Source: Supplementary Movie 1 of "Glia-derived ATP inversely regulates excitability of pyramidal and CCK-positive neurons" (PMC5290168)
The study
The authors express the light-gated channel channelrhodopsin-2 (ChR2-mCherry) in astrocytes of hippocampal area CA1 by injecting virus into hGFAP-Cre mice, cut acute brain slices, stimulate the astrocytes with blue light, and test what this does to nearby neurons.

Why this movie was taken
It is the example recording from a ChR2-mCherry slice; a slice expressing only EGFP serves as control in another movie. Astrocytes were bulk loaded with a calcium dye (Fluo-4 or Rhod-2; probably Fluo-4 here), shown in grey, brighter when calcium rises. ChR2-mCherry is not shown separately. Single confocal view, 20x objective, sampled at 0.9 Hz, played 32 times faster than real time. Printed labels give the phase ("Base", "After stimuli"). In the paper's protocol, 473 nm light (0.5 s pulses at 1 Hz) starts at 2 min and lasts 2 min; the light itself causes artefact noise in the signal. No clock or scale bar.

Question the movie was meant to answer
Does the calcium signal in astrocytes differ before, during and after blue light, and if so where and for how long?

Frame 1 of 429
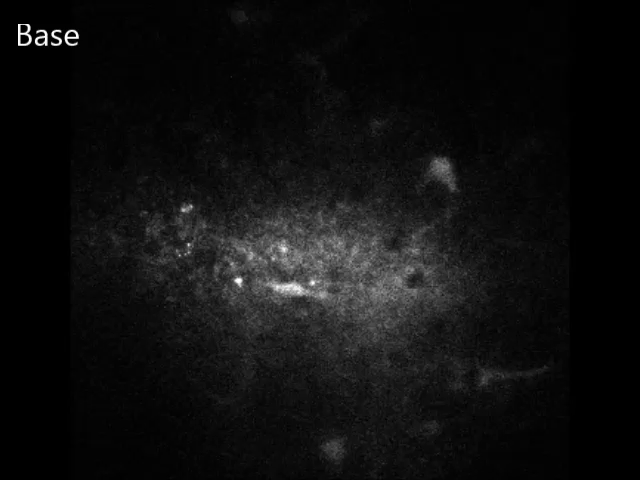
Astrocytes in hippocampal CA1 fill the space between neurons with fine, branching processes that wrap synapses and small vessels. They hardly fire action potentials; instead they signal largely through cytosolic calcium, released from internal stores through IP3 receptors or entering across the membrane, and gap junctions couple them into networks. Here some astrocytes carry ChR2, a cation channel that blue light opens. It admits mostly sodium and protons, with a little calcium, and depolarises the cell. Calcium could therefore rise directly, or indirectly through released ATP, glutamate or potassium acting on neighbours. The experiment asks whether it does, where, and for how long.

The slice is now at rest, before any light. A few rounded cell bodies stand out, one with a stub and another with a long thin process, probably dye-loaded astrocytes. Between them the neuropil gives a diffuse, grainy signal, probably many processes too fine to resolve, while dark round gaps are probably unloaded neuronal somata or vessel profiles. An elongated bright structure and several compact spots may be well-loaded cells, endfeet or trapped dye. One frame cannot separate high calcium from heavy dye loading, so this is the reference for later change, and which cells express ChR2 is not visible.

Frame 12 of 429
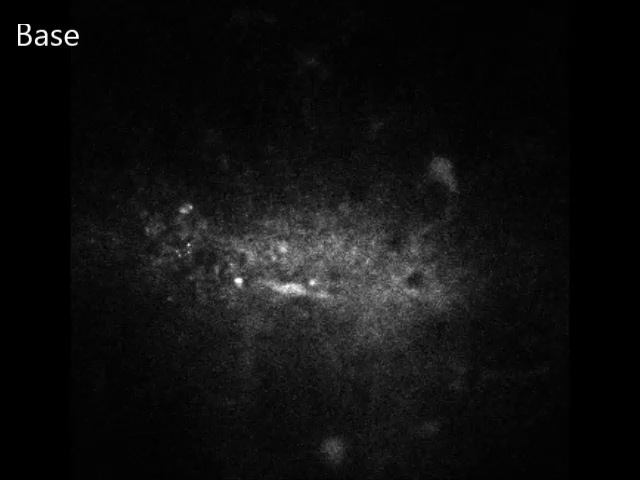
The cells are already changing at rest. Over roughly 12 s, the cell with the long thin process loses most of its signal, its body and process dimming together until they barely stand out. The rounded cell with the stub also dims, but less. If these are astrocytes, each was probably on the falling side of a spontaneous calcium rise that began before the recording, with calcium pumped back into the endoplasmic reticulum and out across the membrane. Spontaneous transients lasting seconds to tens of seconds are well known in slice astrocytes without stimulation.

The rounded cell farther down, the elongated structure and the compact spots hold fairly steady, so bleaching or a focus shift across the whole field is unlikely to explain the strongest loss. Their steadiness fits stable calcium or trapped dye. The neuropil shows only flicker, with no spreading wave. The first frame is therefore not a true resting level for every cell, and the light response must be judged against this ongoing activity.

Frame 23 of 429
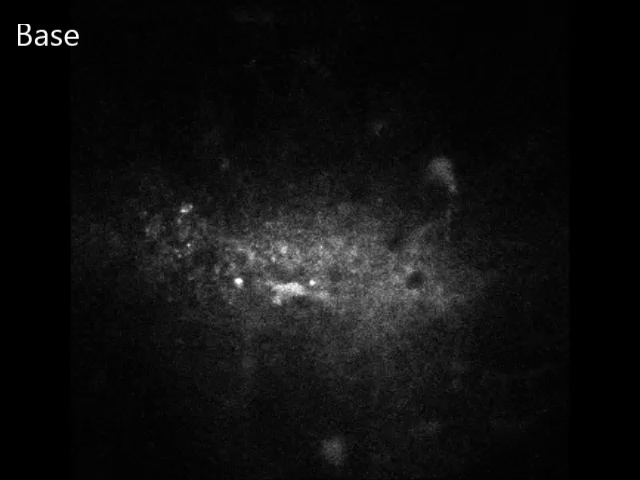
The elongated structure, steady until now, gains a side branch. For most of this interval it barely changes; then, over about 4 s, a lobe lights up along its lower edge, curves partway around a dark gap and is at its brightest now. If this is an astrocyte or its endfoot, calcium is probably rising locally and filling a neighbouring branch, as when IP3-receptor release spreads along a process from store to store. The rise stays local, with no wave entering the surrounding neuropil.

A focus drift could also bring a branch into view, but the compact spots on either side of the structure hold their brightness and position while the lobe gains about a quarter in signal. That favours a local calcium rise, though one event in one optical section cannot settle it. Actual growth of the process is unlikely this fast.

The stubbed cell and the lower rounded cell hold nearly level, and the cell that faded earlier does not recover. No stimulus has been given, so any calcium change here is spontaneous.

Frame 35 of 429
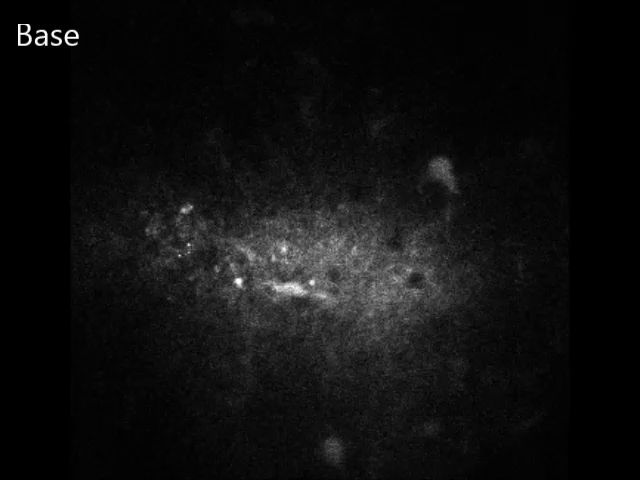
The elongated structure loses the lobe it had just gained. The lobe shrinks back to its earlier level within about 8 s, leaving a narrow streak with a tapering tail, while the main body stays bright. If the lobe was a calcium-filled branch, pumps reloading the endoplasmic reticulum and exporting calcium would clear it on this scale. A local event that spares the parent process is common in astrocytes. The compact spots beside it again hold brightness and position through the whole rise and fall, so a shift of the tissue through the focal plane explains it less well than calcium does.

The stubbed cell begins a gentle rise, gaining nearly a fifth in signal, and a thin upright thread beneath it becomes clearer over the same seconds. The thread is probably one of its processes, brightening with the body.

The lower rounded cell holds steady, and no wave crosses the neuropil. The tissue remains at baseline, without coordinated network activity.

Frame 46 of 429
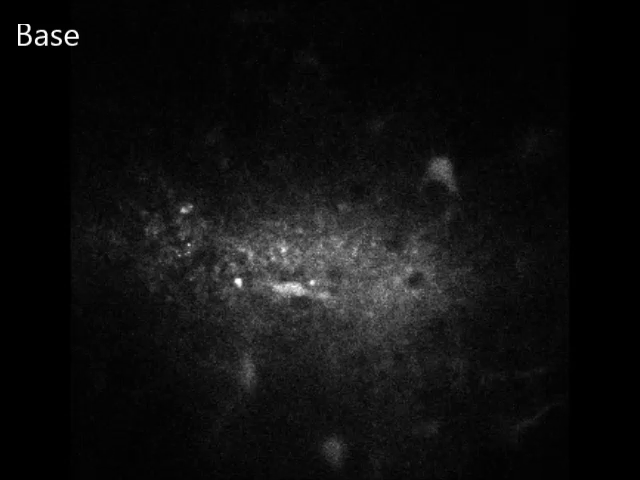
A cell below the neuropil now shows the clearest sign so far of a spontaneous calcium rise. Its faint upright process becomes visible first, with a fainter extension below; a few seconds later its elongated body brightens sharply, roughly doubling its signal within about 4 s, stays bright for about 3 s, and is dimming by the current frame. If this is an astrocyte, calcium release may have begun in the process and then recruited stores in the body, probably through IP3 receptors, before pumps began clearing it. That order is tentative at this sampling rate.

The lower rounded cell and the elongated structure stay nearly level, so a focus shift explains this poorly. The stubbed cell continues its gentle rise and crests now, far less steeply. As the elongated cell fades, thin branched threads become clearer at the far side of the tissue, probably processes of another cell active on its own schedule. No wave links them, so resting activity looks local and asynchronous, and a light response would have to exceed it.

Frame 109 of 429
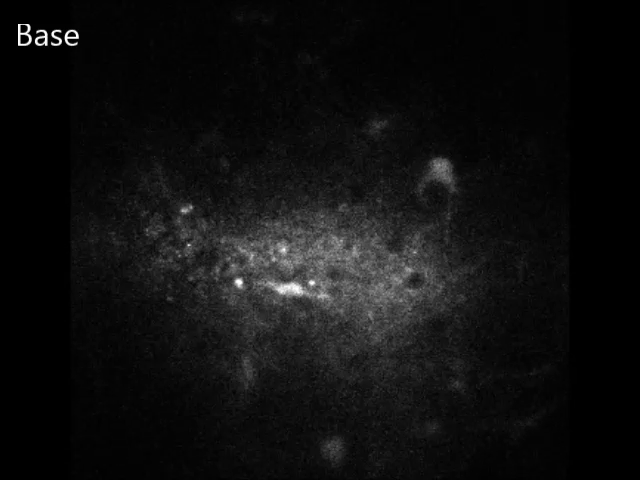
The tissue is still unstimulated after nearly two minutes, and its spontaneous calcium activity repeats. The cell with the long thin process, dark since the opening seconds, lights up again body and process together about 12 s into this interval and fades over the next 15 s. The elongated cell below the neuropil, which had faded almost to background, brightens again about a minute after its first rise and is dimming now. Second transients in the same places strengthen the calcium reading. Probably their stores refilled and their IP3 receptors recovered enough to release again.

Several structures beyond the opposite edge of the neuropil brighten and fade one after another, again without a wave linking them, so coupling through gap junctions does not synchronise these cells at rest. The lobe beneath the bright elongated structure also returns briefly, which fits recurrent local calcium.

The stubbed cell shows thin arms around a round dark profile, probably wrapping a neuronal soma or vessel. After a long gentle plateau it has begun to brighten steadily over the last 8 s or so. No light has been given, so this rise too starts spontaneously.

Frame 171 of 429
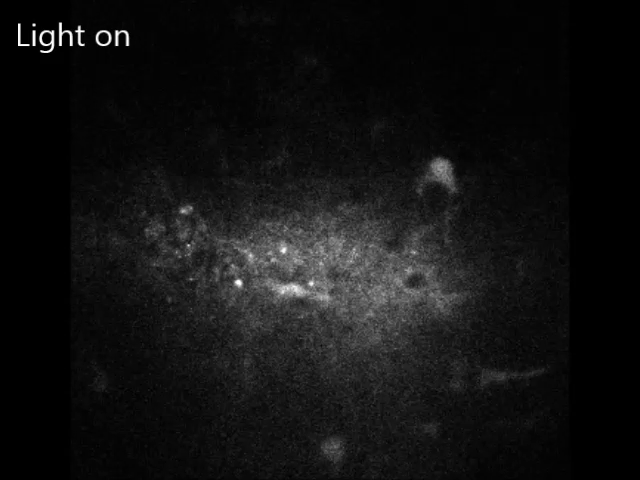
Blue light comes on about 10 s into this interval, but the stubbed cell does not wait for it. Its calcium rise, already under way, peaks 2 to 3 s before the first flicker of the pulses in the haze, then collapses to its lowest level about 15 s later with the light on. That bout is therefore spontaneous, or caused by something other than the pulses. The cell is now climbing steeply into another.

Between about 10 and 20 s after light onset, several separate cells brighten: a small body far beyond the neuropil, then the elongated cell below the neuropil together with a neighbour that had been quiet, then the long-process cell about 5 s later and a faint cell on the other flank. They mostly fade over 10 to 20 s although the light continues; the long-process cell and the faint cell are bright again now.

This group is tighter than those seen at rest, and the elongated cell fires about 30 s after its last rise instead of a minute. Delayed, transient rises suit store release more than a steady leak through ChR2; in other CA1 slices, ChR2-evoked astrocyte calcium depends on stores and on released ATP acting at P2Y1 receptors (PMC5595839). Chance overlap of spontaneous events remains possible.

The lower rounded cell and neuropil show only a regular beat of light artefact, about every 10 s, so small diffuse changes are not evidence.

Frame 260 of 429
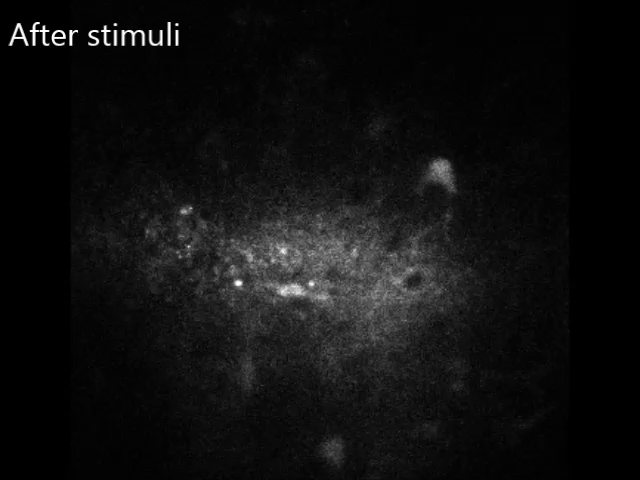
The astrocytes keep firing in separate bouts through the rest of the light and for nearly half a minute after it, with no network-wide rise or collapse when the pulses end. The stubbed cell finishes the bout it was climbing, sinks to its floor, fires again to almost the same height about 45 to 50 s after that peak, and is climbing once more now. Its outline holds steady while its brightness nearly triples, so this is calcium oscillation, not movement. The second fall begins in the last seconds of light and is about half complete when the artefact stops, roughly 10 s before the printed label changes; the latest rise needs no pulses. ChR2 closes within tens of milliseconds, so its current cannot time these later events. IP3-driven store release, self-sustained or supported by transmitters, probably does.

The long-process cell fades and fires again. The neighbour of the elongated cell, which joined the early group, flares a second time late in the light and is nearly gone about 6 s later. The elongated cell itself then strengthens and stays visible past the end of the light, while a small structure across the neuropil brightens briefly about 16 s after it. The neuropil shows no lasting rise.

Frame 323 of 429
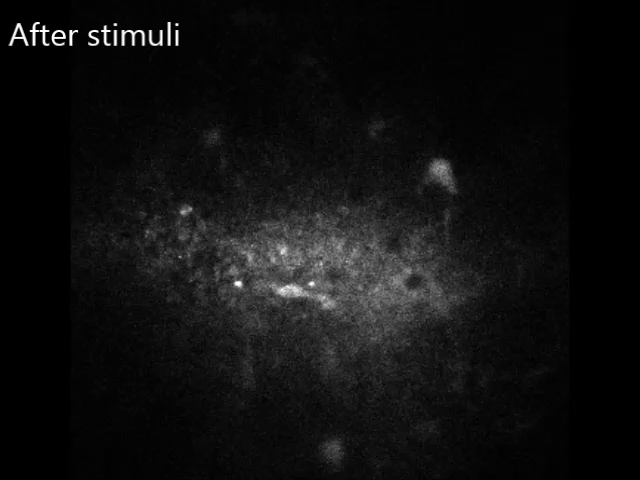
The astrocytes go on signalling locally up to a minute and a half after the light ended, so channel current cannot be driving each event. The clearest comes from the end of the elongated structure about 65 s after the light: it brightens by about half within 6 s, stays bright for a similar time and is mostly dim again 12 s later, while the main body and nearby compact spots hold level in brightness and position. That makes a focus shift a poor explanation. If this is an astrocyte process or endfoot, a local cluster of IP3 receptors probably released calcium and pumps cleared it before it spread. A small spot just below flashes during the same decline.

The stubbed cell completes two bouts about 50 s apart. The second is lower and clearly slower than those under light, lasting nearly 30 s at half height, so its rhythm persists while each release probably weakens. Beyond the neuropil, a cell and its short process that had also fired before the light light up, fading about 6 s later. The neuropil stays level. Most of these bouts resemble baseline activity, so they could be a lingering transmitter effect or simply spontaneous.

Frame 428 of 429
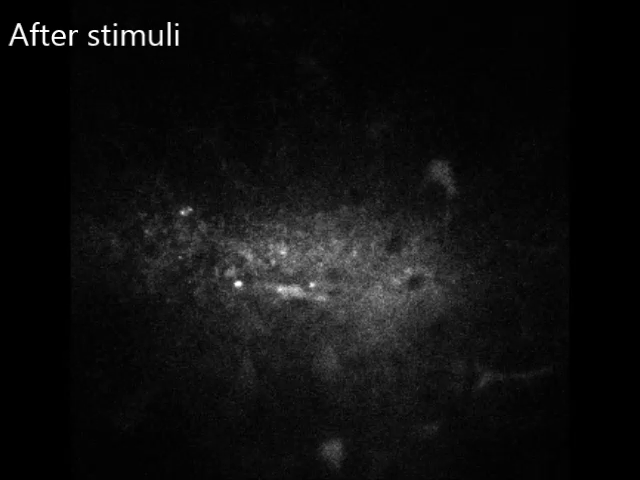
Astrocytes are still firing separate calcium bouts nearly three and a half minutes after the light ended. The tip of the elongated structure repeats its event three times, first strongly, brightening within about 6 s and largely fading over the next 12 s, then about 40 and 55 s later, while the main body only dims slowly, as bleaching or slow drift would cause. This recurrence supports a local release site whose store refills. A small spot beside the structure also flashes more than once for a few seconds.

The stubbed cell completes two more bouts about 50 s apart. The first is its weakest since the rhythm began; the second is stronger, brightening over roughly 20 s and then falling to its lowest level of this interval. Rise and fall of the whole body fit cell-wide IP3-driven release followed by pump clearance, with the amount released varying from cycle to cycle. As the second bout peaks, the long-process cell below the neuropil emerges and stays visible. The elongated cell fires again early in the interval, and small structures across the neuropil flash at other times.

The neuropil shows no rise and no wave links these cells. The slice's closest approach to a joint response remains the early group after light onset; the later bouts could be spontaneous or a lingering transmitter effect.

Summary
Astrocytes use cytosolic calcium as a signal. In other work, IP3 receptors release it from internal stores and pumps restore it; ChR2 in CA1 astrocytes raises calcium largely through those stores and released ATP acting at P2Y1 receptors (PMC5595839). The movie spans about 7.5 min, and its probable astrocytes signal locally and mostly out of step throughout. The long-process cell fires at rest near 60 s, two to three times in the light, and again at the end. An elongated cell below the neuropil fires at rest near 45 and 105 s.

The stubbed cell varies gently for under 2 min, then starts a strong bout under the "Base" label and repeats to the end, with peaks near 120, 185, 235, 280, 330, 375 and 425 s. Its outline changes little during each bout, which supports calcium oscillation over movement. Light artefact runs from frame 119 to 234, about 2 to 4 min as in the protocol; the "After stimuli" label appears about 10 s late. The neuropil shows no lasting rise.

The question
Partly. The clearest candidate for a light effect is early: several separate cells brighten between frames 129 and 142, about 10 to 20 s after light onset, and one of them, beside the elongated cell, was silent at rest and flares again near frame 221. Groups this tight could still arise by chance in about 8 of 100 shuffles. The stubbed cell differs clearly between early baseline (frames 1 to about 100) and later: bouts of about 20 to 30 s recur in the light (frames 178 and 225) and for over 3 min after it (267, 317, 362, 410), becoming lower and at first slower. But its first bout peaks at frame 116, just before the light, at full height, so light did not start the rhythm and may or may not sustain it. Across all active sites, events do not become more frequent: about 13, 11 and 11 per minute before, during and after light. The eight most distinct cells give 4, 6 and 5 per minute, a difference too small to prove. The EGFP control stays flat too (about 8, 8 and 7), as does the BAPTA-loaded slice (about 5, 3 and 5), and neither shows a clear group of events after onset. This single movie therefore suggests a brief early response, without showing a sustained one; more slices are needed.

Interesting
First, the stubbed cell keeps a rhythm of about 45 to 65 s after a quiet start. The rhythm is clear, but its mechanism is a guess: IP3-driven release alternating with store refilling. IP3R2 knockout or store depletion should weaken it, while P2Y1 or glutamate receptor blockers would test whether transmitters sustain it.

Second, the tip of the elongated structure shows no strong event before or during light, then brightens repeatedly from about 65 s after it, with little change in its body. This could be a local release site in a process or endfoot. I am confident in the events, unsure of the structure and of any link to light. Faster volumetric imaging with a vessel label and a genetically encoded calcium indicator would identify it.

Third, this slice is already busier at rest than either comparison slice, and the stubbed cell starts before the pulses. If the dye is Fluo-4 excited near 488 nm, scanning itself may stimulate ChR2, but differences between slices and dye loading are equally possible. Comparing scan powers without pulses, with Rhod-2 and longer excitation, and in EGFP slices would test it.

